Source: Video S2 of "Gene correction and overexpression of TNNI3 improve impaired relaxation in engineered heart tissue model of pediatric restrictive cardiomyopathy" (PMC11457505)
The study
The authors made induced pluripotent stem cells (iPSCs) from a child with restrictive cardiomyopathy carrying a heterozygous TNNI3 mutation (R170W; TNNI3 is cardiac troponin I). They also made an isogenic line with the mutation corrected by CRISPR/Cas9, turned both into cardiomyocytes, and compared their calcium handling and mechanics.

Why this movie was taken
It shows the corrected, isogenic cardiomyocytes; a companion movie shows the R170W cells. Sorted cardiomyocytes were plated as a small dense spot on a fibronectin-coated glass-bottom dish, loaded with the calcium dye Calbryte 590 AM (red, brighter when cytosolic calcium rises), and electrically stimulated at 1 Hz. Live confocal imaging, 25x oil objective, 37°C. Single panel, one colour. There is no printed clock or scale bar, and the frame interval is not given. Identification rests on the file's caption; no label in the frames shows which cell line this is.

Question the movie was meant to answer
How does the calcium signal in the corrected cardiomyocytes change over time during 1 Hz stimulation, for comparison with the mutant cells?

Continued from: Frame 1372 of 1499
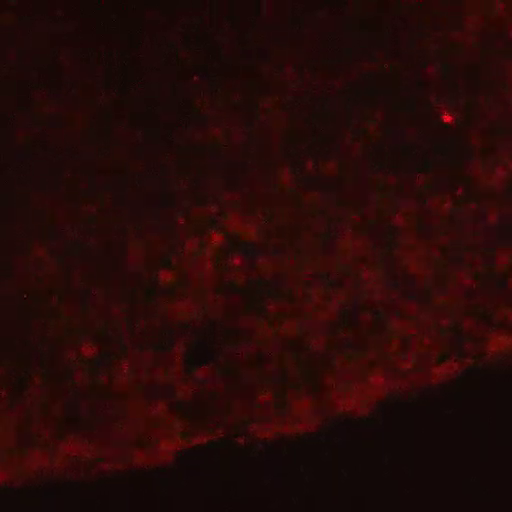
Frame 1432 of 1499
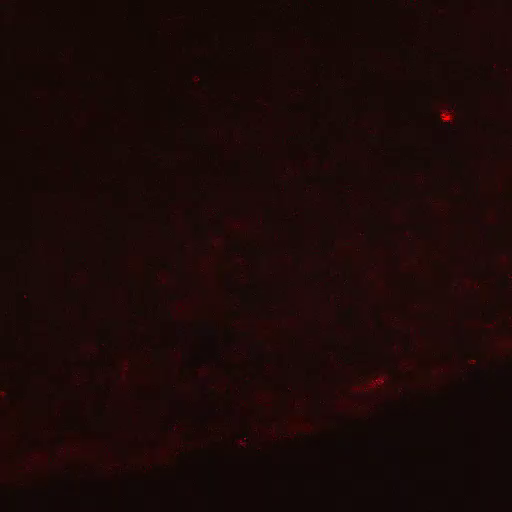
The corrected cardiomyocytes clear the sixteenth transient and then rest, with no new release before frame 1432. If onset was around frames 1349–1354, most of the cytosolic Calbryte 590 signal has fallen by frame 1382, 28–33 frames later, while rounded bodies remain distinct. They are much fainter at 1392, so the fast phase again ends within about a third to just under half of a cycle. SERCA probably drives this phase, with nuclei or slower cells lagging.

The small remaining decline ends by about frame 1412, and the cells then hold a low, nearly flat signal through 1432. That fits balanced leak and removal before the next pulse, expected around 1439–1444. No diastolic build-up is visible, although bleaching or dye loss could hide a slow rise.

The margin smooths as calcium falls, consistent with relaxation. The elongated patch is compact at 1392 and longer by 1402, then changes little through the plateau, so its calcium or trapped dye does not follow its neighbours' decline.

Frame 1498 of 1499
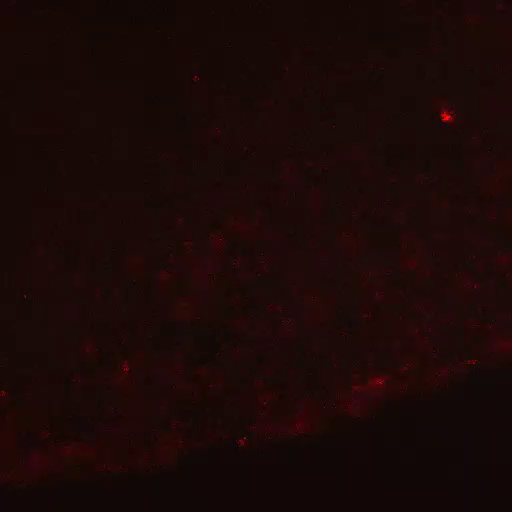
The corrected cardiomyocytes fired a seventeenth shared calcium transient and have almost finished clearing it. Calbryte 590 is already bright across margin and interior at frame 1443. With release expected no earlier than about 1439, onset was probably at 1439–1443, so the sheet still follows the 90-frame rhythm, presumably one response per 1 Hz pulse. The signal gains further at 1454, so release or nuclear filling probably continues after the first rapid, ryanodine-receptor-driven rise.

By 1465 the cytosol has dimmed around persistent rounded bodies, and by 1476, 33–37 frames after onset, most signal is gone. If 90 frames make a second, SERCA-led bulk removal takes about 0.4 s here. A dark slit beside the margin widens at 1454 as the outline notches, then closes as it smooths, fitting contraction and relaxation.

The faint residue at 1498 resembles earlier mid-cycle tails. This movie shows regular, full recovery without missed beats or visible calcium build-up; whether correction causes that requires the R170W recording.

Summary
In these corrected iPSC-derived cardiomyocytes, each electrical pulse probably opens L-type channels, triggering ryanodine-receptor release from the sarcoplasmic reticulum. SERCA and sodium-calcium exchange then restore low cytosolic calcium. Only calcium and movement are visible here; the channels and pumps are inferred.

The sheet fired 17 shared transients, the first already under way at frame 1 and the rest every 90.2 frames (near 88, 179, 268 and onward to 1442). If each answers a 1 Hz pulse, a frame of the file lasts about 11 ms, but the scan behind it takes about three frames (33 ms). Calbryte 590 reached half its rise within about 2 frames and its peak at about 10 (0.12 s). It lost half by 20 frames (0.22 s) and nine-tenths by 33 (0.37 s), and was flat by about 50-60. A quiet diastole followed until the next beat.

Frames caught at the instant of firing (1, 88, 178, 268) show only the margin side bright. The boundary follows the scan lines, not the slanting margin, and shifts steadily from beat to beat, so it records the scan's position and not conduction inward. Debris of steady brightness moves in every beat: a margin speck shifts within about 10 frames of release, and an interior spot is pulled furthest at about 26 frames and is back by about 40.

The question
The corrected cells produce a regular, synchronised transient every 90 frames: a steep rise, rapid fall, slower tail and flat diastolic period. All 16 complete beats agree closely in peak and diastolic level, without missed beats, alternation or diastolic build-up. Frames 809–889 show one cycle well, and frames 559 and 649 show how closely beats repeat.

The companion R170W recording beats at the same 90-frame spacing, which supports one response per pulse in both. Its calcium stays above 90% of peak for about 20 frames, against about 8 here, and has lost nine-tenths only 44 frames after onset, against 33. The steep part of the fall, from 90% to 10%, takes about 19 frames in both. The difference is thus a prolonged high-calcium phase more than a slower fall. This fits altered release or buffering by troponin, but is one field per line. Times in seconds assume 1 Hz capture, and a single-wavelength dye cannot give calcium concentration and may include motion effects.

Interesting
1. Rounded bodies stay bright after surrounding cytosol dims, at the same sites in every beat (frames 829, 1189, 1372). They start with their surroundings but peak about 2 frames later and lose half their signal about 6 frames later. Nuclei of human stem-cell-derived cardiomyocytes behave this way (PMC6466844), so nuclei are the likeliest identity, though slow-clearing cells remain possible. A live nuclear stain with separate nuclear and cytosolic traces would test this.

2. An elongated margin patch stays bright through diastole (436, 1129, 1498) and shows no clear transient of its own; brightening neighbours mask it. It could be a calcium-overloaded cell, or debris or trapped dye. A ratiometric indicator and viability dye would separate these.

3. Movement follows calcium: the interior spot is displaced most about 15 frames after the calcium peak, when roughly three-quarters of the rise is gone. This may reflect the delay from troponin activation to shortening and relaxation, though the spot could be pulled passively by other cells. The order is secure; force is not measured. Simultaneous motion tracking and calcium imaging in both lines, with a myosin inhibitor such as blebbistatin as control, could test whether R170W alters relaxation separately from calcium decay.

